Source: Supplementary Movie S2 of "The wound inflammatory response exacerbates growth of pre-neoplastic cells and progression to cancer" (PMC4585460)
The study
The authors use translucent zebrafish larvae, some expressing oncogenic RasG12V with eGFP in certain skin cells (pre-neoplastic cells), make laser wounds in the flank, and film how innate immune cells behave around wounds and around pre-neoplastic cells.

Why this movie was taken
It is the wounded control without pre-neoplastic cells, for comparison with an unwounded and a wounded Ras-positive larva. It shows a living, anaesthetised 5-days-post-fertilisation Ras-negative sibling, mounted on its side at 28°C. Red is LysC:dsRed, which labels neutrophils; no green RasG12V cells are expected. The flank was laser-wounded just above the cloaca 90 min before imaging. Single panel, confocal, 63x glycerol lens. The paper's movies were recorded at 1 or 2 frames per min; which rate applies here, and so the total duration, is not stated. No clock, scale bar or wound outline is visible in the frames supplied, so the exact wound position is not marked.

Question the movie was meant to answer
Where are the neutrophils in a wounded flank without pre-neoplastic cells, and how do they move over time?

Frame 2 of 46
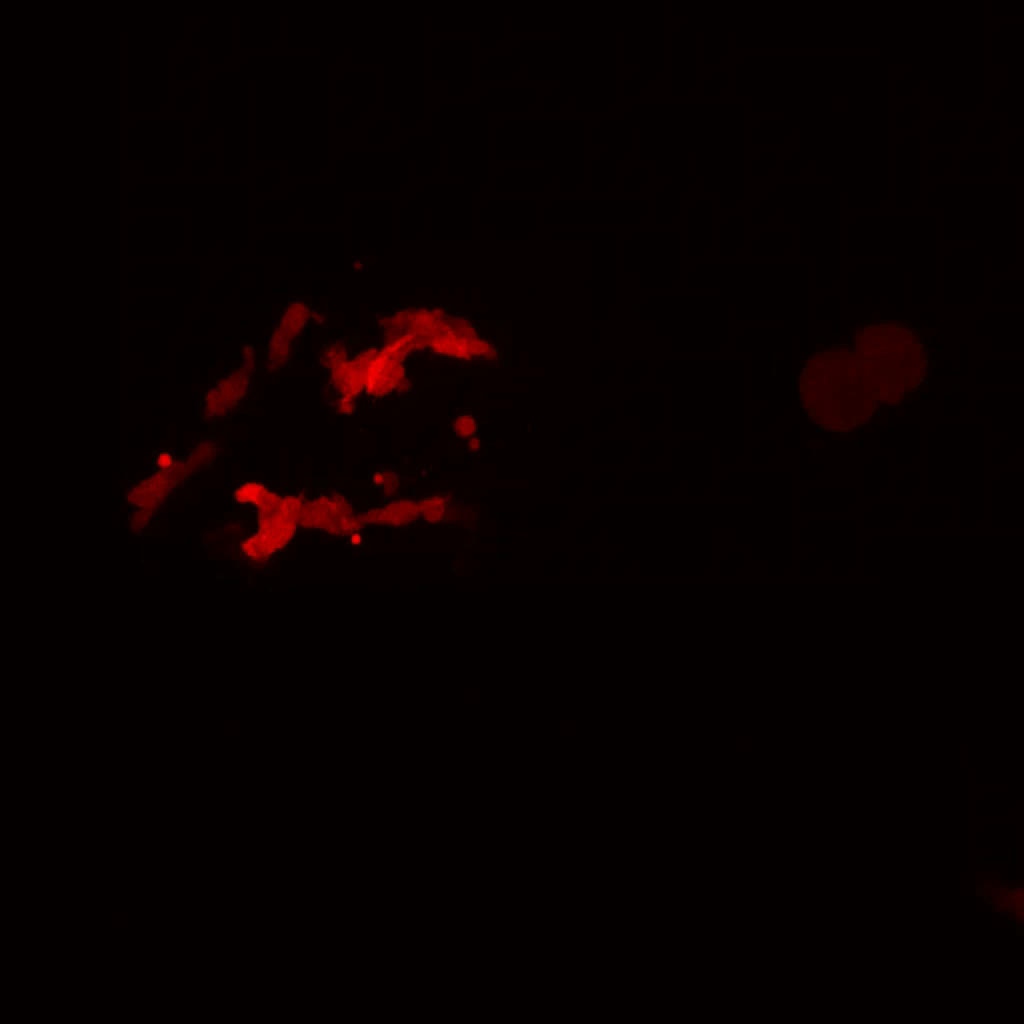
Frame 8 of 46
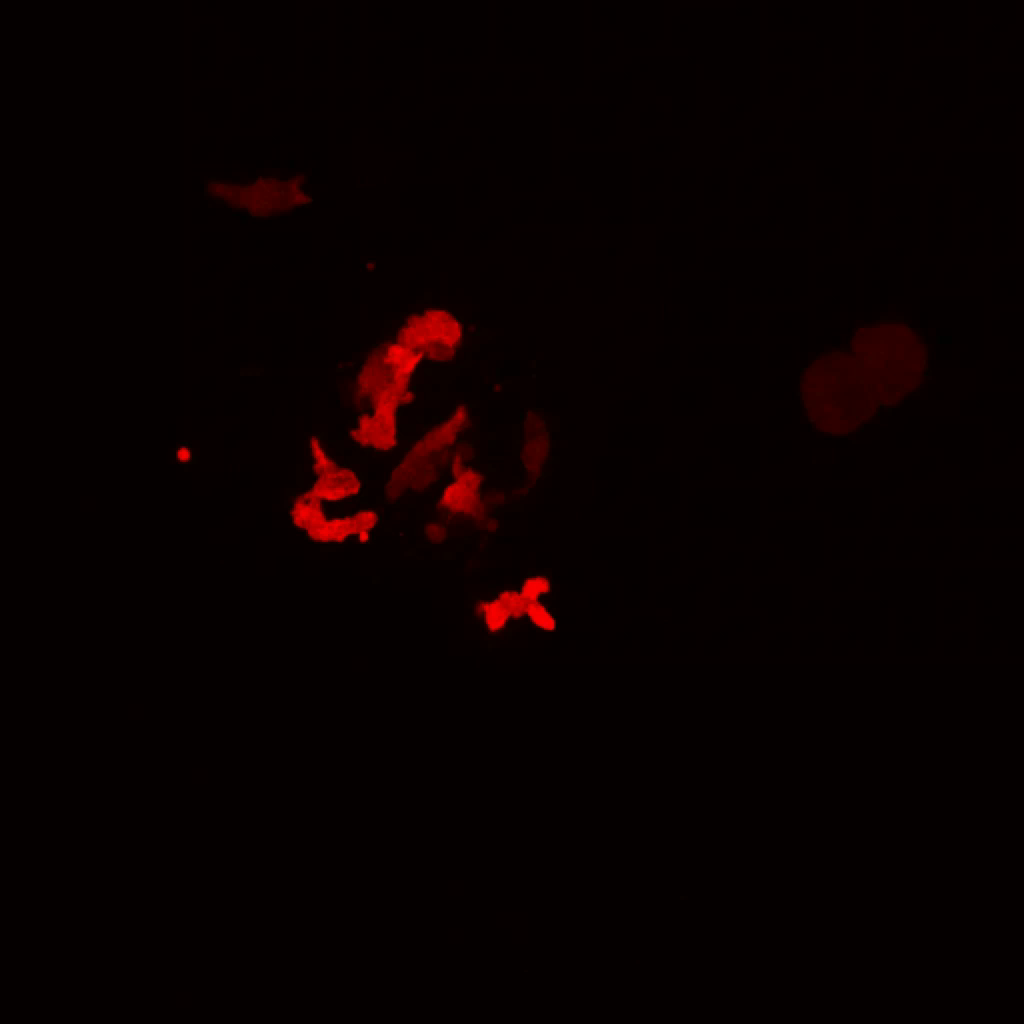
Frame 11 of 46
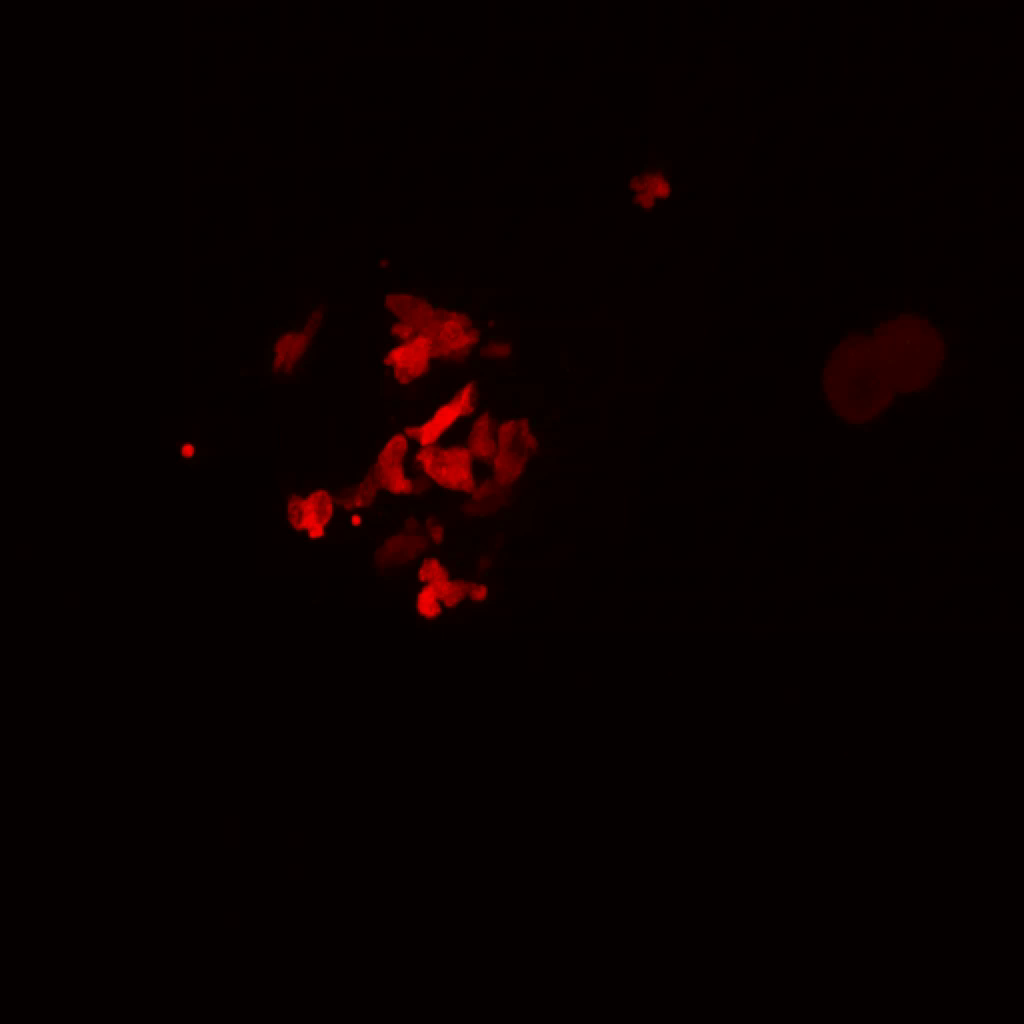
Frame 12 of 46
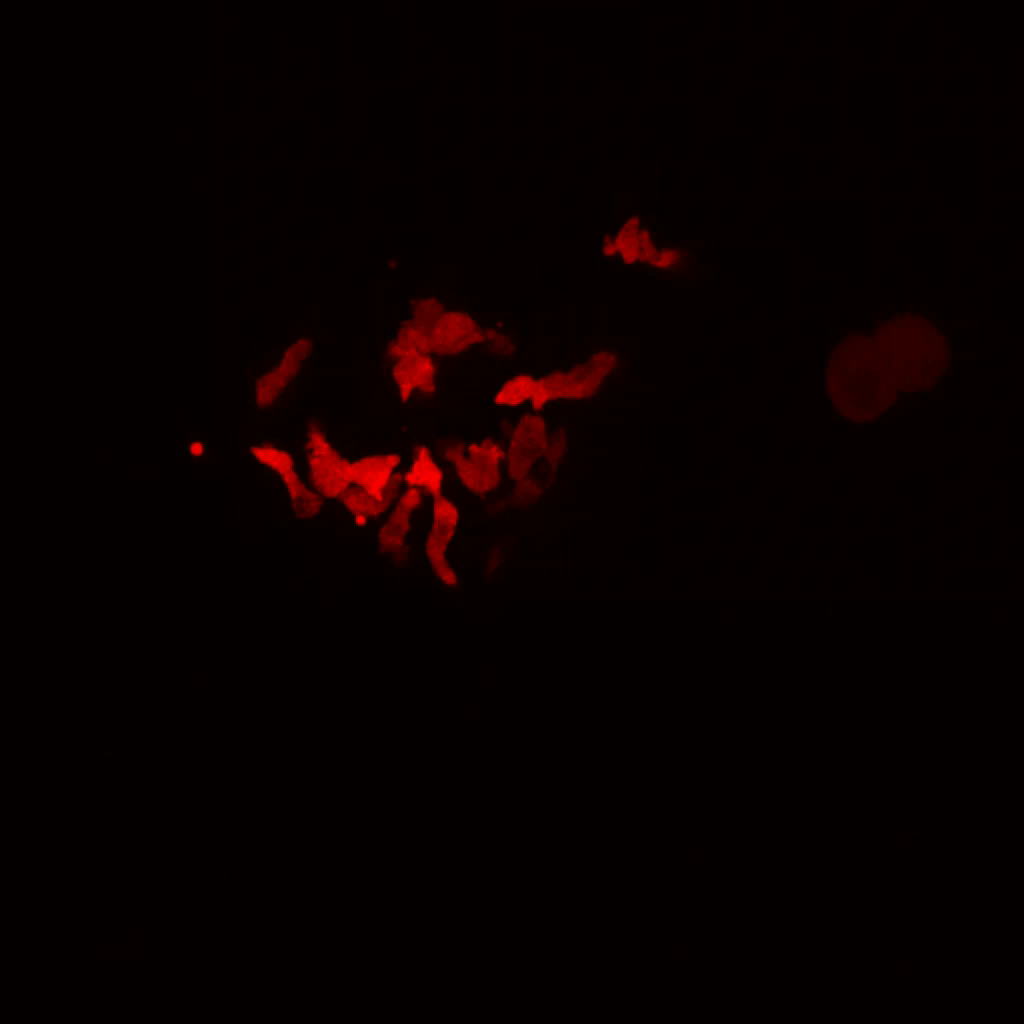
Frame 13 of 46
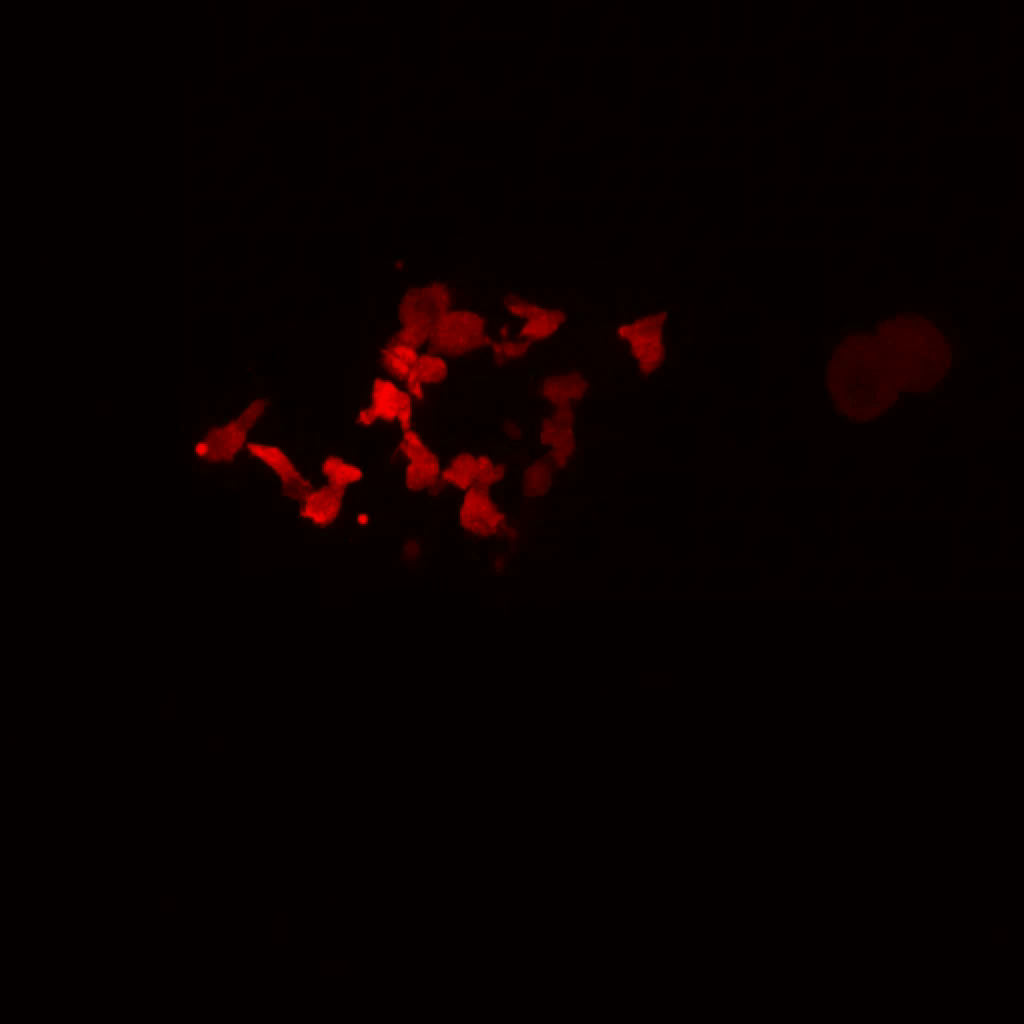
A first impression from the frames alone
Landmark bodies converge, suggesting the wounded tissue deforms or shears rather than drifting as one sheet. Seen: by eye on the contact sheets, the gap between the isolated body and the inner near-side body shrinks by roughly a quarter from frame 2 to about frame 37. The gap from the inner body to the faint upper one also shrinks, while the isolated-to-upper spacing barely changes. The two large spheres hardly move. The shift is smooth, stops around frames 35-40 and then slightly reverses. The notes treated this as drift. Rigid drift cannot change spacing between landmarks. Inference: the tissue under the patch may be contracting or swelling, which is plausible at a closing epithelial wound. Alternatively the bodies lie in layers that slide over each other, or neutrophils slowly push the inner body. The slide ends near the time the neutrophils slow, which may be coincidence.

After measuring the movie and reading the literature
Specks near a wound shift unevenly on screen
Specks around a laser wound in one zebrafish larva change their on-screen spacing by up to about a quarter, but three specks left of, above and below the wound keep their distances during the main shift, so this is more likely a change in the larva's position plus one speck slipping than the wound pulling shut.

What could not be tested comes first. Depth is lost in the exported projection, so 3D tracks, the deciding test, cannot be made. A purely rigid tilt leaves a 3.4 px misfit where one simulated rigid object with 2 px noise leaves 1.2 px. The cause is therefore inferred.

The observation is real. The isolated and inner near-side bodies close from 208 to 152 px between frames 2 and 37 (-27%), inner-to-upper by 15%, isolated-to-upper by 3%; tracking scatter is 0.3-3 px. These landmarks do not drift as one flat rigid sheet.

Counting all gaps narrows it. From frames 13/15 to 36-38, 6 of 10 gaps among five landmarks shrink by more than 5%, 3 are flat and 1 grows. The flat ones join the isolated, upper and lower bodies, which lie to the left of, above and below the authors' ellipse or near its edge. These three move almost together, by 75-80 px. The shrinking gaps involve either the inner body or the far sphere. A contracting wound should draw the surrounding three together; over this period it does not. After frame 37 they do approach by 4-5%, which is against my reading but small.

The sphere is not a quiet reference either. It jumps between frames 9 and 10, and its outline and overlap with its neighbour change. A tilt of only 10-20 degrees with landmarks 54-101 um apart in depth fits as well as any larger angle, and a rigid 3D body beats every flat model for five landmarks except that, on a four-landmark subset, a stretching sheet is slightly better. I favour a posture change plus a separate shift of the inner body, at about 50%. The jump is not undone by the later drift, so I no longer call the drift a relaxation. Neutrophils touch the inner body; whether they push it is untested.

None of three other movies shows the same convergence: 19 of 27 gaps in the unwounded larva stay within 2%, the wounded Ras larva has 3 shrinking and 12 growing of 41, and the DPI-treated wounded larva has 19 of 21 growing.

The passages and figures of the paper I opened do not report this; they mention clones moving to wounds over days. Wound-directed skin motion, measured after registration, is known in larval fins. In this movie, neutrophil tracks should be corrected for a non-rigid shift of up to about 130 px. It is not evidence of wound contraction.

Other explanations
1. N slides in its own layer, or neutrophils push it: about 25%, as the main cause of the N gaps. For: both non-sphere gaps that shrink involve N; N moves about 13 px left and 24 px up relative to I-U-L; neutrophils repeatedly touch it. Against: cannot explain the S gaps; part of its loss falls at the field-wide jump. Contact causing movement is untested.
2. Wound closure or contraction: about 10%. For: all S gaps shrink; I-U, I-L and U-L fall 4-5% after frame 37; the paper describes clones drifting to wounds over days. Against: I, U and L flank the wound on three sides and do not converge over frames 13-37 (0 of 3 gaps); N-L widens; 0 of 3 other movies match, S4 expands.
3. Whole-flank shortening by muscle along the image's horizontal axis: about 10%. For: S gaps. Against: I-U and I-L, partly along the same axis, stay flat. Untested.
4. Tracking, identity or zoom artefact: about 5%. Against: changes of 56-105 px versus 0.3-3 px scatter; similarity fits poorly.

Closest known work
Nearest: PMC7721437 (opened, passages): larval zebrafish tailfin skin moves towards a laceration, measured after rotation-translation registration on a distant region. Same: tissue motion near a wound and the need to remove drift. Differs: fin, 15-min response, labelled basal cells. 
PMC11487088 (opened, passages): brain wounds in larval zebrafish close by tissue contraction attributed to microglia. Differs in organ, cells and time scale (up to 24 h).
PMC4585460 (source, opened): clones move passively towards wounds over days.
PMC6080847, PMC4920144: search openings only.
Left as new: only that this one movie's landmarks do not share a 2D rigid frame; no new biology is shown.

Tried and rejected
Automatic chaining of N, L and upper-right dots jumped to neutrophils; N and L were re-seeded by eye, poor frames dropped, dots excluded. Template tracking of the lower-right comma failed before frame 31. Chained patches in other movies drifted and were replaced by reference templates. My first account, relaxation after a twitch with one-axis shortening of the whole field, was narrowed: the jump and slow phase do not mirror each other and I-U-L does not shorten during the main shift. The claim that tilt needs implausible angles was withdrawn after capped fits.

